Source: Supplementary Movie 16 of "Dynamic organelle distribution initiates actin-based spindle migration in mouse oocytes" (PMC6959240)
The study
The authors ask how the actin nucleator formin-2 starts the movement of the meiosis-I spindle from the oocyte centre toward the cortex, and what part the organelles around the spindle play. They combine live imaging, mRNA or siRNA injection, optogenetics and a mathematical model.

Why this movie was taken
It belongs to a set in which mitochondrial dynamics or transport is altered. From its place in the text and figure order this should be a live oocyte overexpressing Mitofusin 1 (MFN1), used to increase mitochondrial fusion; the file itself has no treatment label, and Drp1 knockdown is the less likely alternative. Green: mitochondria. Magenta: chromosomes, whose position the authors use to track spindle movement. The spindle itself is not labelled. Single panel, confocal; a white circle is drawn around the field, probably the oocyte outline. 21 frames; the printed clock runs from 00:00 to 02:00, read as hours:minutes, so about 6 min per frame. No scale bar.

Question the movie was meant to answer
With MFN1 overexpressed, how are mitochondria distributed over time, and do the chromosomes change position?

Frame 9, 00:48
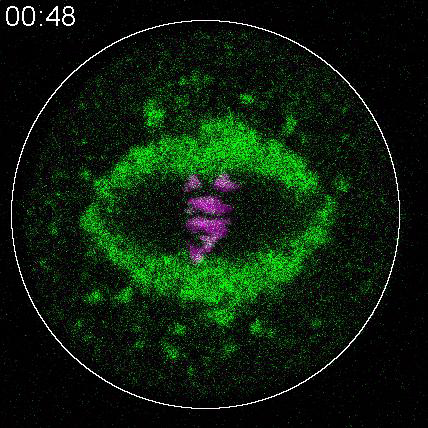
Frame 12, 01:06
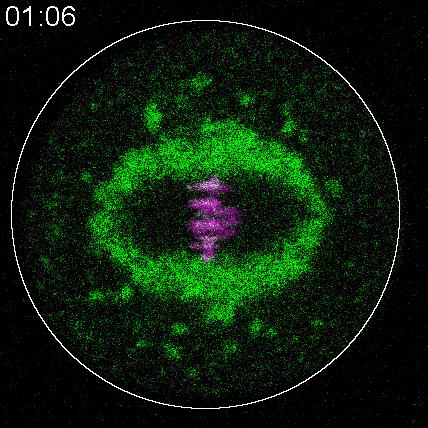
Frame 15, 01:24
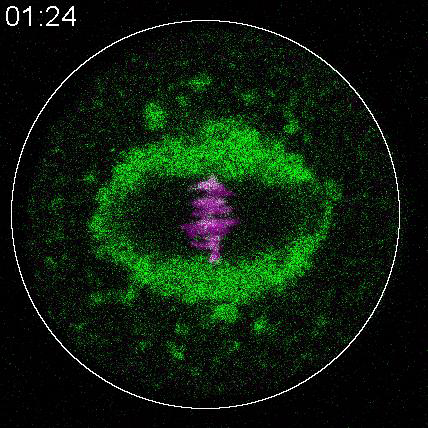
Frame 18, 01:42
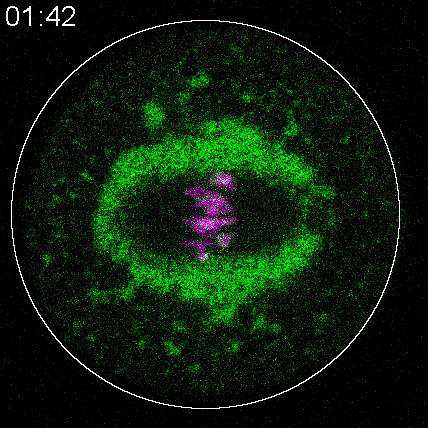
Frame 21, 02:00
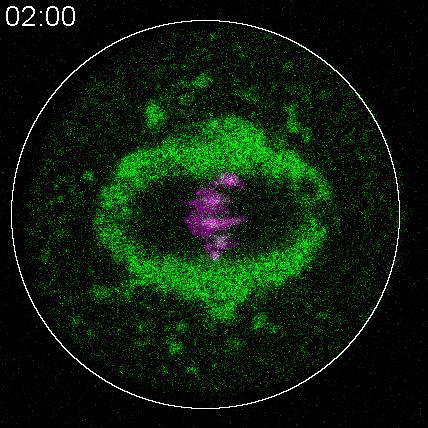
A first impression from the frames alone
A lasting difference in polar mitochondrial cover does not move the spindle, and the weak pole is not the one first open. Frames: the pole that starts with a gap closes over and becomes blunt and continuously covered. The opposite pole becomes pointed, thins from about 01:18-01:24, and is still the weaker one at 02:00. Relative to the outer clusters the plate makes no clear net advance. Knowledge: in the study's model, unequal reaction forces from actin pushing on mitochondria can grow into movement. Inference: local cover may be a poor proxy for force, MFN1 may uncouple the layer from the push, the imbalance may be averaged out in depth, or this may be a polarised state filmed just before migration.

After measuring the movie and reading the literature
Uneven mitochondrial shell, unmoved spindle: film too short
In one mouse egg cell overproducing the mitochondrial fusion protein MFN1, the mitochondrial layer became mildly thinner at one presumed spindle end for about half an hour while the chromosomes hardly moved, but unmanipulated egg cells in the same study wait about that long at a similar imbalance, so this film cannot show that the imbalance fails to move the spindle.

What this film cannot test comes first: it is one oocyte, one optical plane, no actin label, ending at two hours. No other MFN1 movie exists in the set.

The meiosis-I spindle of a mouse oocyte is wrapped in mitochondria. The authors propose that actin growing from the spindle surface pushes on this wrapping, so a spindle with more mitochondria behind it than in front moves forward. Movie 16 is their MFN1 example; its frames match the MFN1 OE row of Fig. 4j.

The first reader saw correctly. The left pole begins with a gap, closes within about 30 min and stays covered. The right pole begins better covered, thins from frames 14-15 and remains weaker at 02:00 (thinnest-point signal 64 versus 237). Left/right cover in a 10 µm band goes from about 0.8 through 1.0 to a peak of 1.4 and ends at 1.3. The effect is local: a 14 µm band gives 1.1-1.3, and an axis tilted by 8 degrees gives 1.16-1.27 without a clean reversal. During the thinning, the chromosomes move 0.13 µm relative to outer clusters (95% -0.32 to +1.24). The same kind of tracking finds 9.0 and 6.2 µm in Movies 13 and 9. Earlier, the plate may have lagged 1.2 µm toward the then-thinner left pole, but a second drift method does not support that size.

It does not follow that a lasting imbalance failed to move the spindle. The paper sets symmetry breaking at a ratio of 1.2 and reports a mean 35 min wait in six oocytes before directed migration, with points from about 30 to 45 min. Here the ratio passes 1.2 only 30-36 min before the end. In 2 of 2 comparison movies the plate waits at an equal or larger ratio: Movie 13 at 1.25-1.38 for an hour with less than 2 µm of creep, Movie 9 above 2.2 for 30 min with about 0.2 µm. Six of six published wild-type oocytes start near 1.3-2 with almost no displacement. Against this reading, Movie 13 does creep about 1 µm in 36 min, and the MFN1 group migrates less often, so this spindle may have been blocked for good.

Depth is the other limit: the chromosome image widens and lower clusters shift up, so tilt may exaggerate the thinning.

One modest point remains. The text calls the shell evenly distributed, while its example is uneven at the poles. Whether MFN1 blocks growth of an imbalance is untested. Supplementary Figs 6 and 7 add nothing on this, and searches found no pole-by-pole time course. A real, small observation with a mostly ordinary explanation.

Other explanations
1. MFN1 holds the shell together so that imbalance relaxes instead of growing (about 0.15). For: cover shifts between poles and eases after 01:36; the MFN1 group migrates less. Against: 1 oocyte, 36 min; reversal depends on the axis chosen; controls look the same at this ratio; the small early leftward lag toward the then-thinner pole, if real, points to intact coupling. Untested: longer films, F-actin.
2. Depth effect: tilt or roll carries the right cap out of the section (about 0.2). For: single plane, chromosome image widens, faint haze remains at the right cap in frames 15-18, lower clusters shift up 6-8 px while upper ones do not; Movie 14 shows what looks like such a tilt late in the film. Against: upper and side clusters keep high match scores. Needs z-stacks.
3. Pure drift or bleaching (below 0.03). Drift is real but was subtracted; bleaching is not one-sided.
4. Local cover contradicts the force model (below 0.03). Needs imbalance well beyond the published lag; this film does not have it.

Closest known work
Nearest, opened: PMC6959240 (the source). Same oocyte, treatment and kind of metric. It already reports that imbalance precedes movement by about 35 min in normal oocytes and that MFN1 spindles mostly fail to migrate. What is left as new: in 1 MFN1 oocyte the poles are measurably uneven and the thinner pole changes, where the text says even.
- PMC9619047 (passages only; Miro1 loss in oocytes): abstract reports mitochondrial aggregates; my keyword search in it found no polar-imbalance versus movement test.
- PMC11095938 (passages only; FMNL2 knockdown): spindle migration fails and mitochondria clump; no pole-by-pole time course in the passages read.
- PMC9568670 (abstract only): a mitofusin variant tethers mitochondria into perinuclear clusters; not a meiotic spindle study.
- Dalton and Carroll 2013 (cited in the peer review and PMC9619047; not opened).

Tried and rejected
- First circle fit for the main movie in a check failed (centre 123, 242); its main-movie numbers are discarded and replaced by checks.
- Whole-shell phase correlation was not used as reference because the shell itself moves; separate outer clusters were used.
- Raw rightward plate movement toward the weaker pole looked like model-predicted motion but is matched by cluster drift.
- The 1.2 µm leftward lag in the first half fits a push toward the then-thinner pole, but the second drift method halves it or more and the clusters may not represent the whole cytoplasm; not claimed.
- Movie 14's shift toward its thicker pole looked like a counterexample to the model, but frame-by-frame viewing suggests tilt from about 01:48; not claimed.
- Literature searches gave no pole-by-pole mitochondrial time course in fusion-enhanced oocytes.

